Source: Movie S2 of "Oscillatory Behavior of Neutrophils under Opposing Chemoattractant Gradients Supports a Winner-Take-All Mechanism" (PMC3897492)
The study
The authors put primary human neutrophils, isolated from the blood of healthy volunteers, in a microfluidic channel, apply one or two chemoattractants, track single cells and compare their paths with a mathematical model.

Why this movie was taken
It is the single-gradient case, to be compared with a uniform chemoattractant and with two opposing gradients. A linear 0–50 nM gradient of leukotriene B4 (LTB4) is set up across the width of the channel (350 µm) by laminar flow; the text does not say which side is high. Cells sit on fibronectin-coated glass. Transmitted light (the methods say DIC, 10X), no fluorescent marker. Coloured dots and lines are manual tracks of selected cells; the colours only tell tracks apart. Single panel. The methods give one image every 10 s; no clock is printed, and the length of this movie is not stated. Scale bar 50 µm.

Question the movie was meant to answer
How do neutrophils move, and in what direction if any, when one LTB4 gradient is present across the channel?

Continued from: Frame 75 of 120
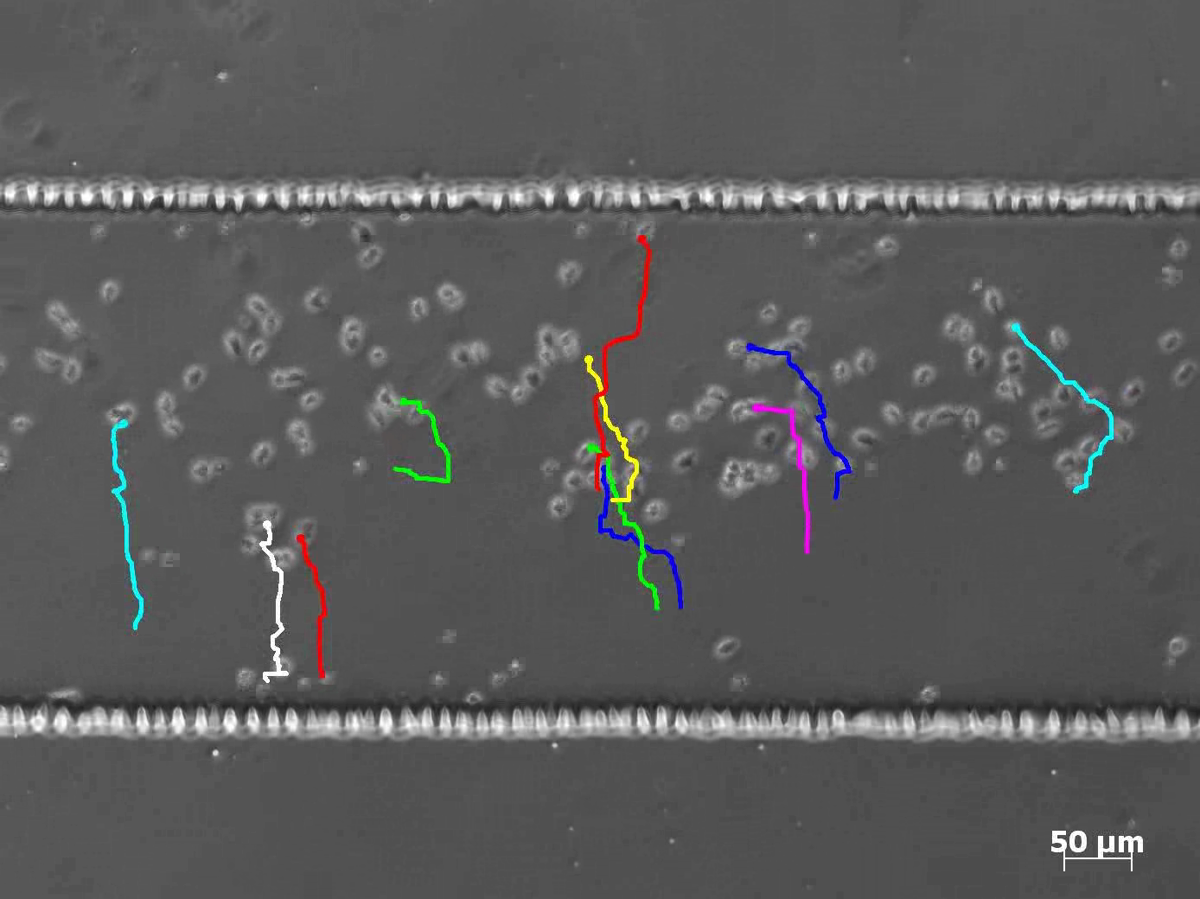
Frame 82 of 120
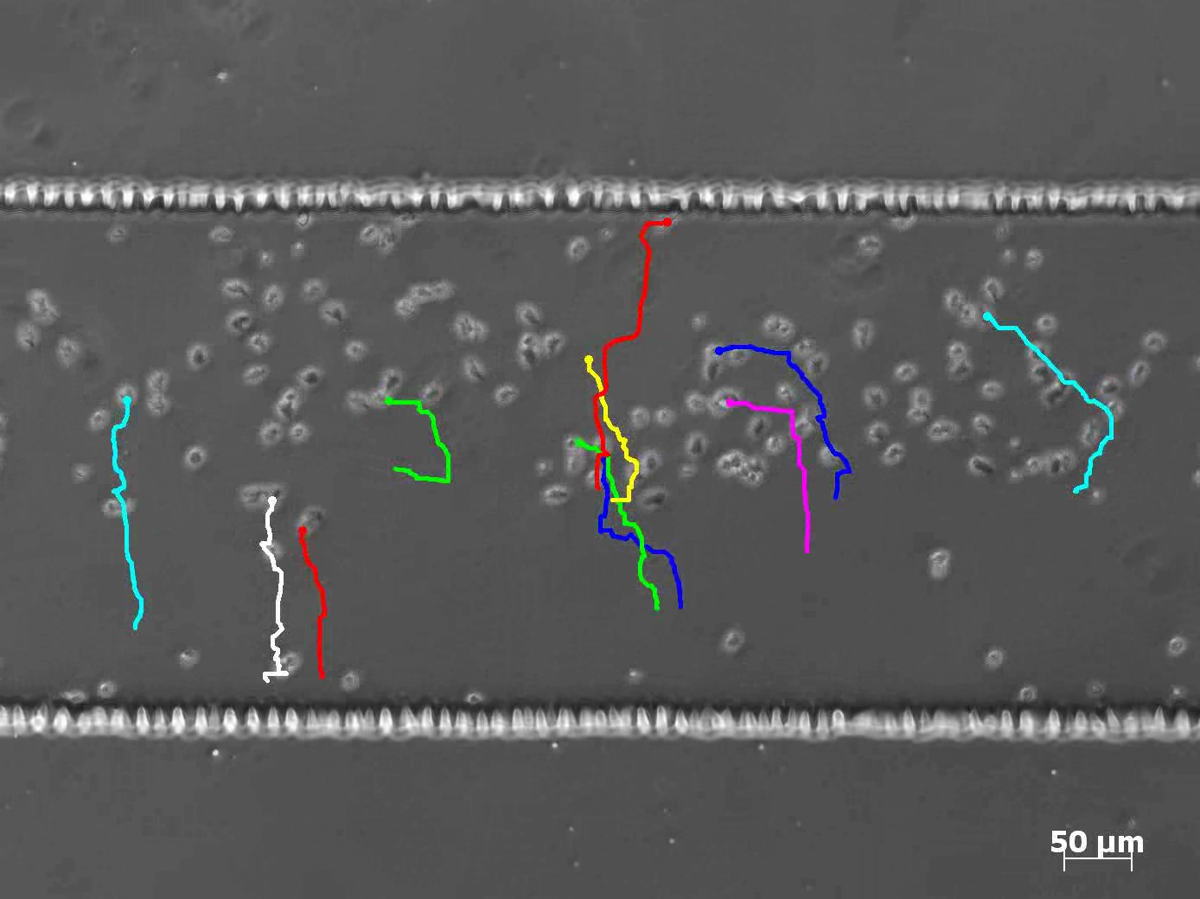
The lead neutrophil has reached the end of its climb: leading red gains another 13 µm or so, then runs about 15 µm along the opposite wall, with steps of up to about 7 µm in a nominal 10 s. The wall blocks further ascent, so its polarised front probably deflects along it; a tug or a lagging marker could add to the fastest steps.

The tracked cells now differ with position. Low in the gradient, white and left cyan climb 17–18 µm in a nominal 70 s with little net sidestep. From mid-channel up, right blue, magenta, right cyan and mid-channel green move 12–23 µm mainly along the channel, all the same way. Uniform drag or tilt should have shifted the low cells too, so this weakens both as sole causes. Nor has the bias across the channel failed higher up: about two-thirds of the untracked cells from mid-channel upward gain more than 5 µm, typically about 10, while more of them shift the same way as the tracked cells than the other. A lateral cue, perhaps flow acting on cells that grip less firmly, therefore adds to the climb in most cells and outweighs it only in some.

The mid-channel clump below magenta persists, so its cohesion still outweighs chemotaxis.

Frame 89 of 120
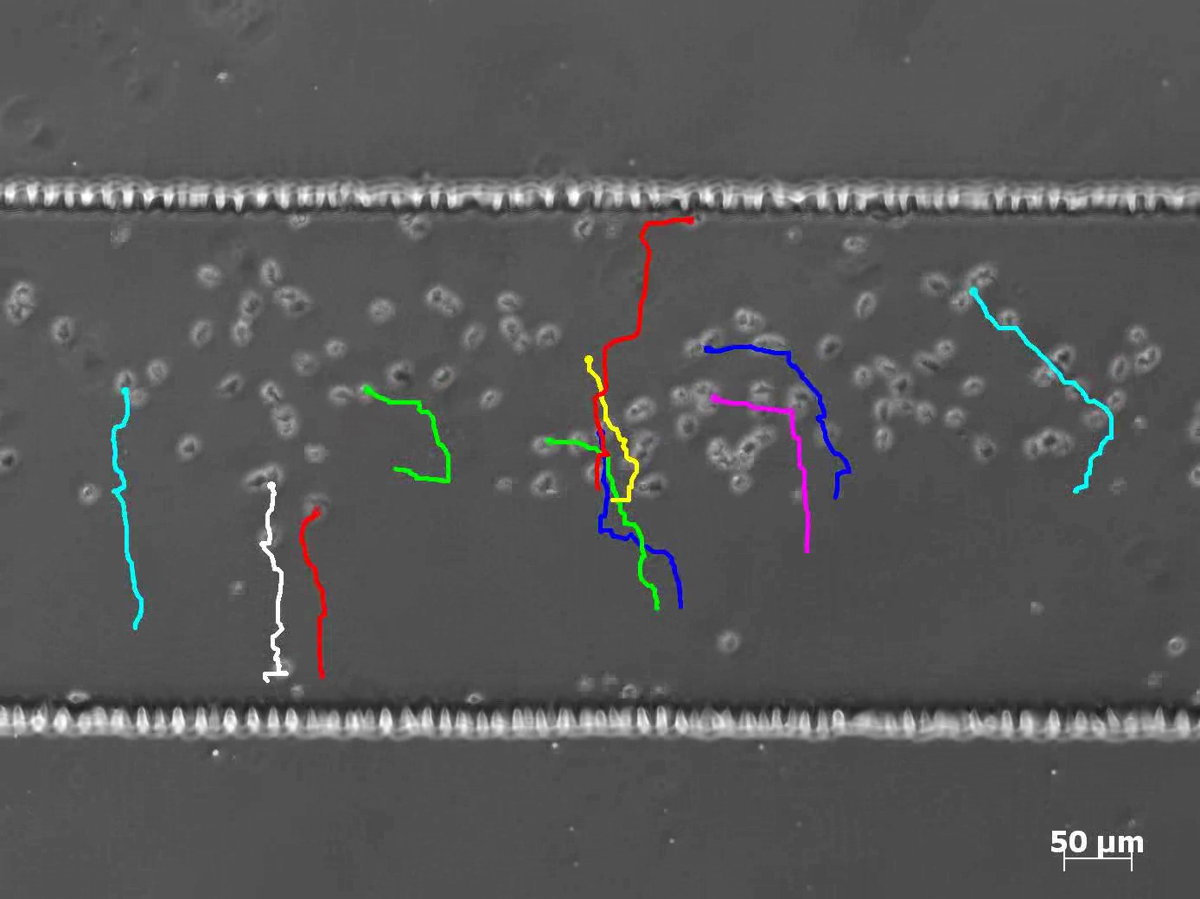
Chemotaxis persists in cells at quite different positions. In a nominal 70 s, white and near-wall red climb about 11–14 µm low in the gradient, while right cyan climbs about 18 µm and reaches roughly 84% of the way across, near 42 nM LTB4 if the far wall is rich. Most untracked cells above 70% climb as well. Lower blue, masked by other tracks in the previous interval, reappears about 26 µm farther up. Position alone therefore does not decide who climbs: right cyan is well above lower green, which slides about 21 µm almost purely sideways near mid-channel.

Leading red crawls a further 17 µm along the opposite wall in small steps, with a cell visible just ahead of its marker, so its run there is probably active migration. It travels against the sidesteps of lower green, mid-channel green, magenta and right blue; near-wall red also veers its way. Flow cannot therefore be dictating every lateral heading, though drag should be weak close to a wall.

The clump below magenta changes from a compact row to a more open group without dispersing, so its contacts rearrange while still holding cells together. A large cell low in the gradient that was present for a single frame is gone in the next, so it was passing with the flow. The solitary attached cell near it stays but does not yet climb.

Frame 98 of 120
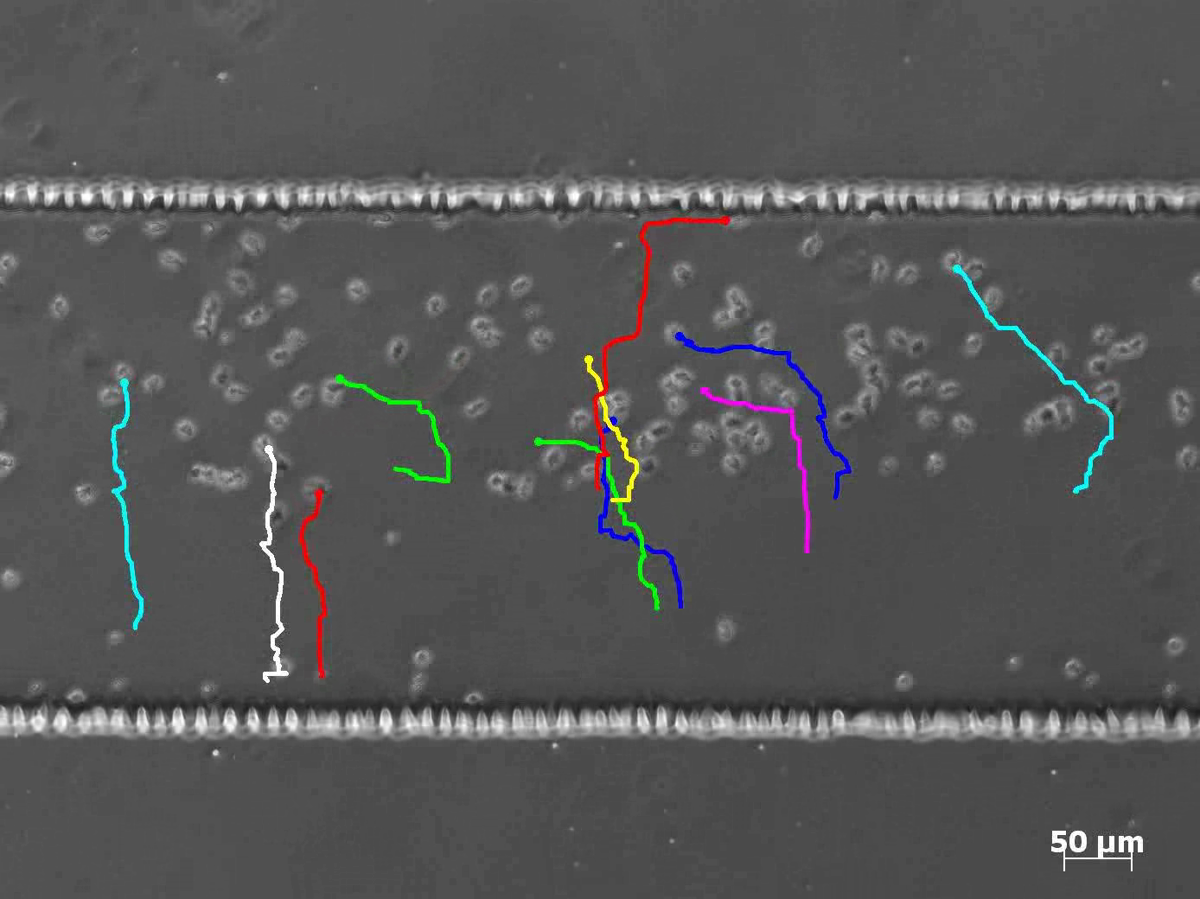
Cohesion and chemotaxis turn out not to exclude each other. The clump below right cyan rises gradually by about 17 µm in a nominal 90 s with its cells still together, and the group below magenta rises about 12 µm. This corrects my view that cohesion there outweighs chemotaxis: several cells probably keep their fronts biased by LTB4 and pull the rest along. Between the right blue and cyan tracks, neighbouring cells gather gradually into a chain, so attached cells also meet by crawling; LTB4 relay is possible, but chance contact suffices.

White climbs about 27 µm to mid-channel, near-wall red 15 and right cyan 18, reaching almost nine-tenths of the way across, whereas left cyan gains only 6. Right blue and mid-channel green slip about 20 µm along the channel while climbing 8–10 µm, so the lateral bias tilts their paths without cancelling ascent. Leading red moves 26 µm along the wall the opposite way, slowing later.

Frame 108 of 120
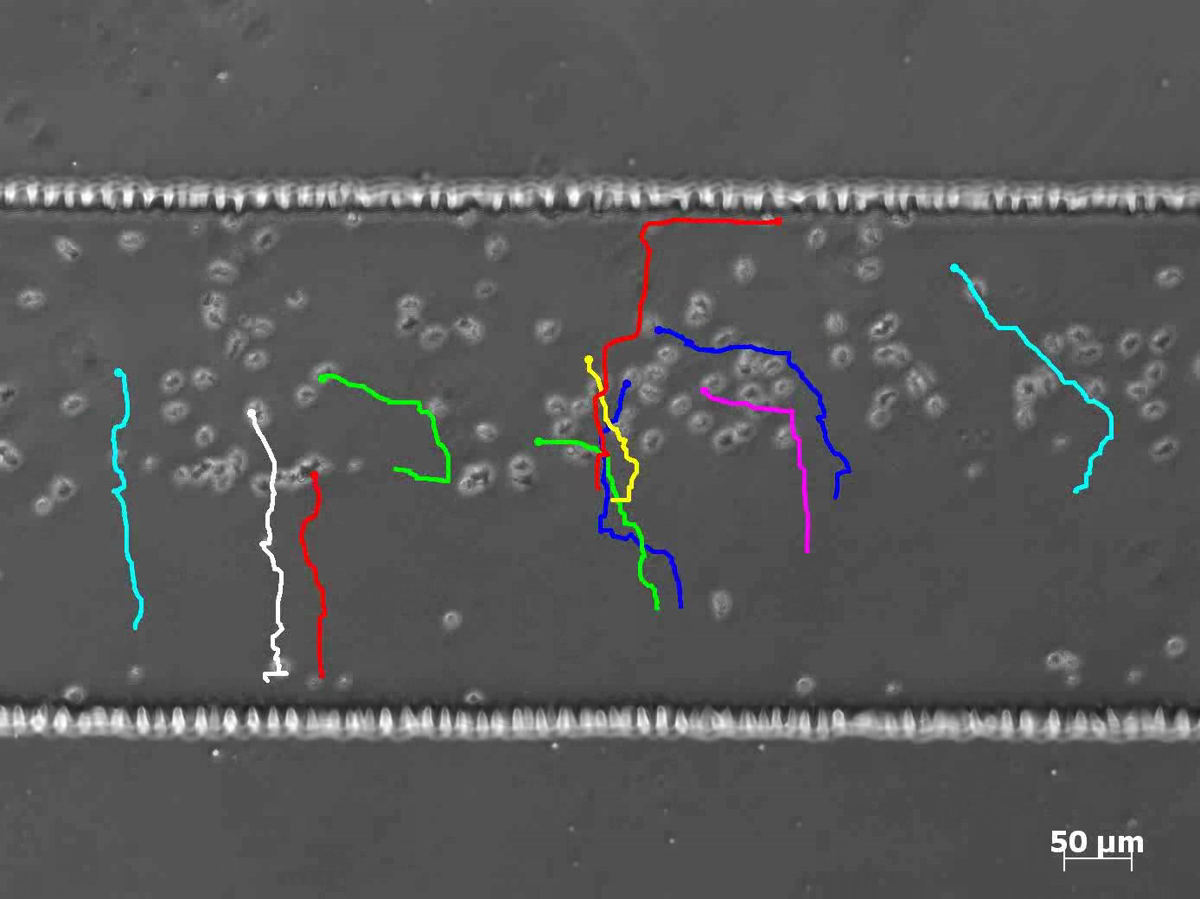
The neutrophils still climb, including one with no help from neighbours. A solitary, drawn-out cell about a fifth of the way across gains some 18 µm in a nominal 100 s, so it needs neither contact nor, probably, LTB4 relay to find the heading.

White and lower blue pause for about 30 s, then climb 23–26 µm at roughly 20 µm/min: a fresh example of intermittent protrusion. Near-wall red gains 12 µm and left cyan 7. Mid-channel green and right blue slide 12–15 µm along the channel, gaining at most 4, with white veering their way but lower blue the opposite way, so drag or tilt still cannot explain every sidestep.

Leading red runs about 38 µm along the wall in 70 s, unusually fast for crawling, then stops; I was too confident in calling that travel active. Lower green, magenta and right cyan barely move while nearby cells do, so their tracks may have ended.

Clumps remain labile: one row lengthens toward near-wall red, while the chain right of it splits.

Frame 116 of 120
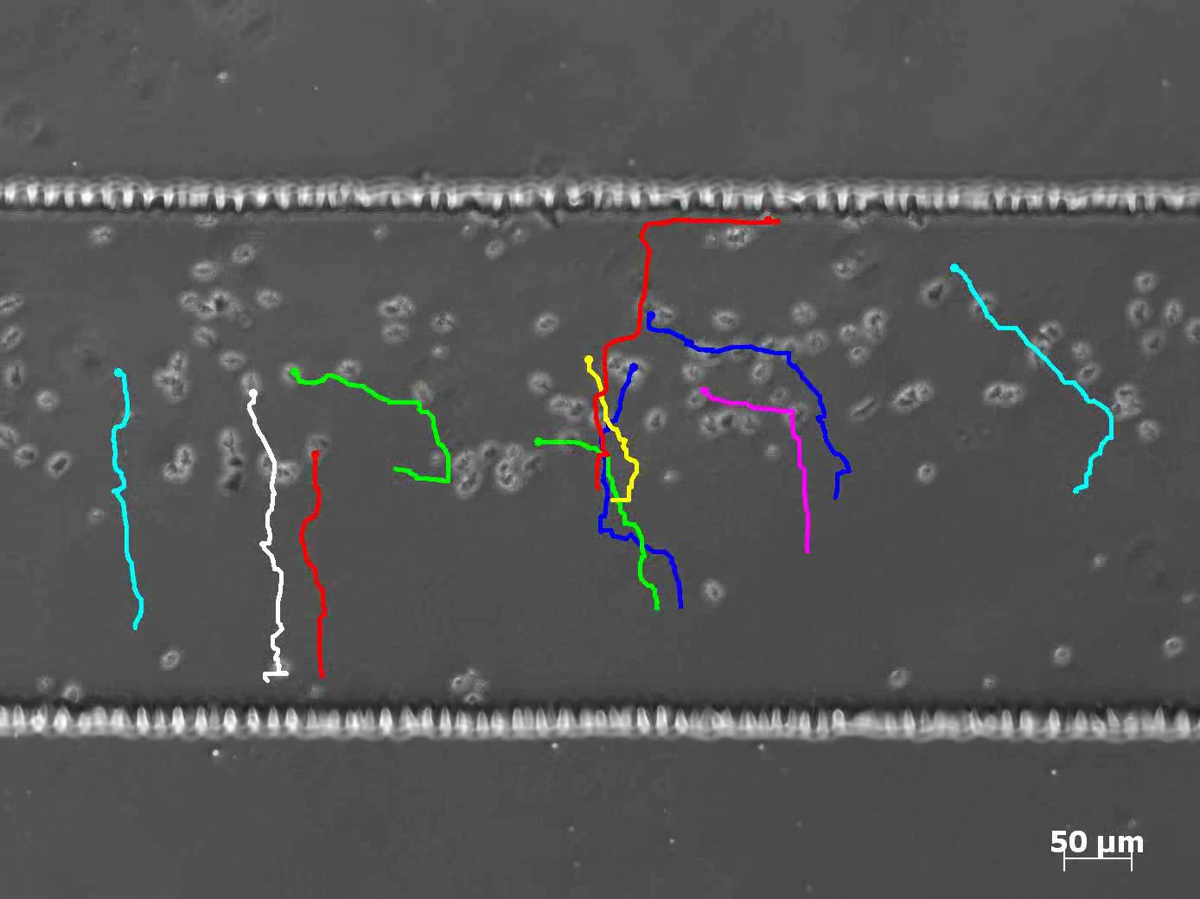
The neutrophils keep their heading toward the opposite wall even this late. In a nominal 80 s near-wall red gains about 16 µm, white 15, and lower blue 12, mostly in its first 40 s. Right blue first edges along the channel, then turns and climbs about 11 µm, so its long sidestep had not cost it the LTB4 bias; a new dominant front probably formed. The solitary low cell rises only about 9 µm, slower than before.

Mid-channel green still slides about 21 µm along the channel for 4 µm of climb, while lower blue veers slightly the opposite way, so lateral movement remains cell-specific. Leading red steps back about 7 µm along the wall, so it may be held there or wandering. Left cyan joins the unmoving markers, with no clear cell beneath it; its track has probably ended.

The row near white splits into clumps. Single cells still appear abruptly, and one beyond magenta then holds its place without climbing: attachment alone does not produce chemotaxis at once.

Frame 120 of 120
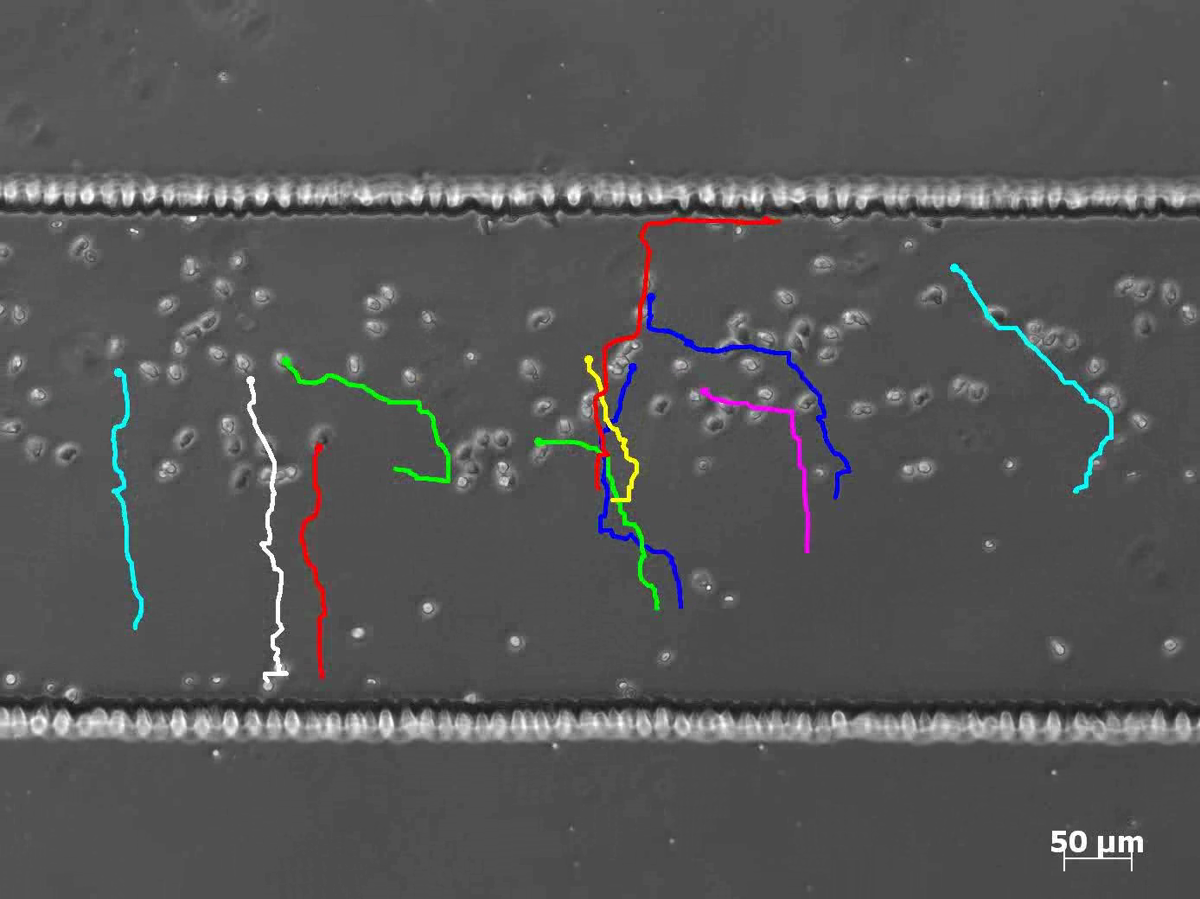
The neutrophils finish the movie still climbing the inferred LTB4 gradient. In a nominal 40 s right blue gains about 13 µm straight across the channel, at about 20 µm/min, and white 10. Mid-channel green climbs about 8 µm while sliding 7, so its long sideways run, like right blue's, had not erased its bias. Near-wall red gains about 5 µm; lower blue and leading red stay put.

One clump between left cyan and white gradually separates, probably as its cells pull apart. The bright centres appear everywhere at once with a focus shift, so they are not a cell response. Round cells arrive near the low wall within a single frame, brought by flow.

All eleven tracks end nearer the opposite wall, white by about 220 µm in a nominal 20 min. This fits sustained, intermittent chemotaxis. BLT1 signalling adapting to the rising background would explain it, but nothing here reports receptor state, and the rich side remains inferred.

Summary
Human neutrophils turned a shallow cue into a sustained, intermittent crawl across the channel. From other work, LTB4 acts through BLT1 and Gi to promote actin growth at the front, while myosin contracts the rear and integrins grip fibronectin; none of these is visible here. During the first nominal 20 s (frames 1–3), flow removed loosely held cells while anchored ones showed no shared heading. By about 90 s (frame 10), seven tracked cells were moving away from the near wall. Two near-wall cells set off later, climbing clearly by 5 min (frame 31). Cells ran and paused out of step, with many runs at 10–20 µm/min, in the range seen with LTB4 elsewhere (27 µm/min in confining mazes [PMC5789854]). Untracked cells around mid-channel joined from the first minutes, but those nearest the opposite wall mostly did not. The lead cell neared that wall at 12–13 min and then moved along it. By 20 min (frame 120), all eleven tracks ended 80–220 µm closer to it. The untracked population also shifted from mid-channel into the opposite half, although flow removed some weakly held cells.

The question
The neutrophils move persistently toward one wall, perpendicular to flow, with pauses and sidesteps. Frames 10, 23, 52 and 82 show the directional climb, and frame 120 its net result. The paper's uniform 50 nM LTB4 movie is the matching control: its eleven tracked cells end split between the two walls (six against five) on more winding paths (net displacement about half of path length, against 0.8 here). Drag, track selection and LTB4 as a mere stimulant of motility therefore do not explain the shared heading; a gradient does. Which side is rich is still inferred, some tracks ended early, and BLT1 dependence and adaptation are not tested.

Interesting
1. Ten of eleven cells end displaced the same way along the channel, by about 2 to 138 µm; the exception ran along the wall. In the uniform-LTB4 movie ten of eleven also end displaced to that same side, so a tilted gradient is not needed. Drag or flow sensing probably biases fluctuating fronts. I am confident of the pattern, less of its cause. Reverse or stop the flow and see whether the shift follows.

2. Clumps formed by flow capture and crawling contact, and some climbed intact (frame 98). Their cells may pull together or relay LTB4. Ascent is fairly certain; cooperation is speculative, since a solitary cell also climbed. Block LTB4 synthesis, or separately Mac-1 or L-selectin–PSGL-1, and compare clumps with single cells.

3. In the first 8 min, about 70% of untracked displacements around mid-channel exceeded 5 µm upward, against about 13% beyond 70% of the width; after frame 57 more than half did so there, and the lead cell climbed at 94%. With a BLT1 dissociation constant near 1 nM [PMC2600610], receptors should be largely occupied over most of the channel, so reading the slope there is surprising. Early saturation, a flatter gradient near the wall, or late-arriving responders could explain the change. Confidence is moderate for the pattern and low for the cause. Map the gradient with a dye, follow individual cells from the start, and vary mean LTB4 and slope independently.

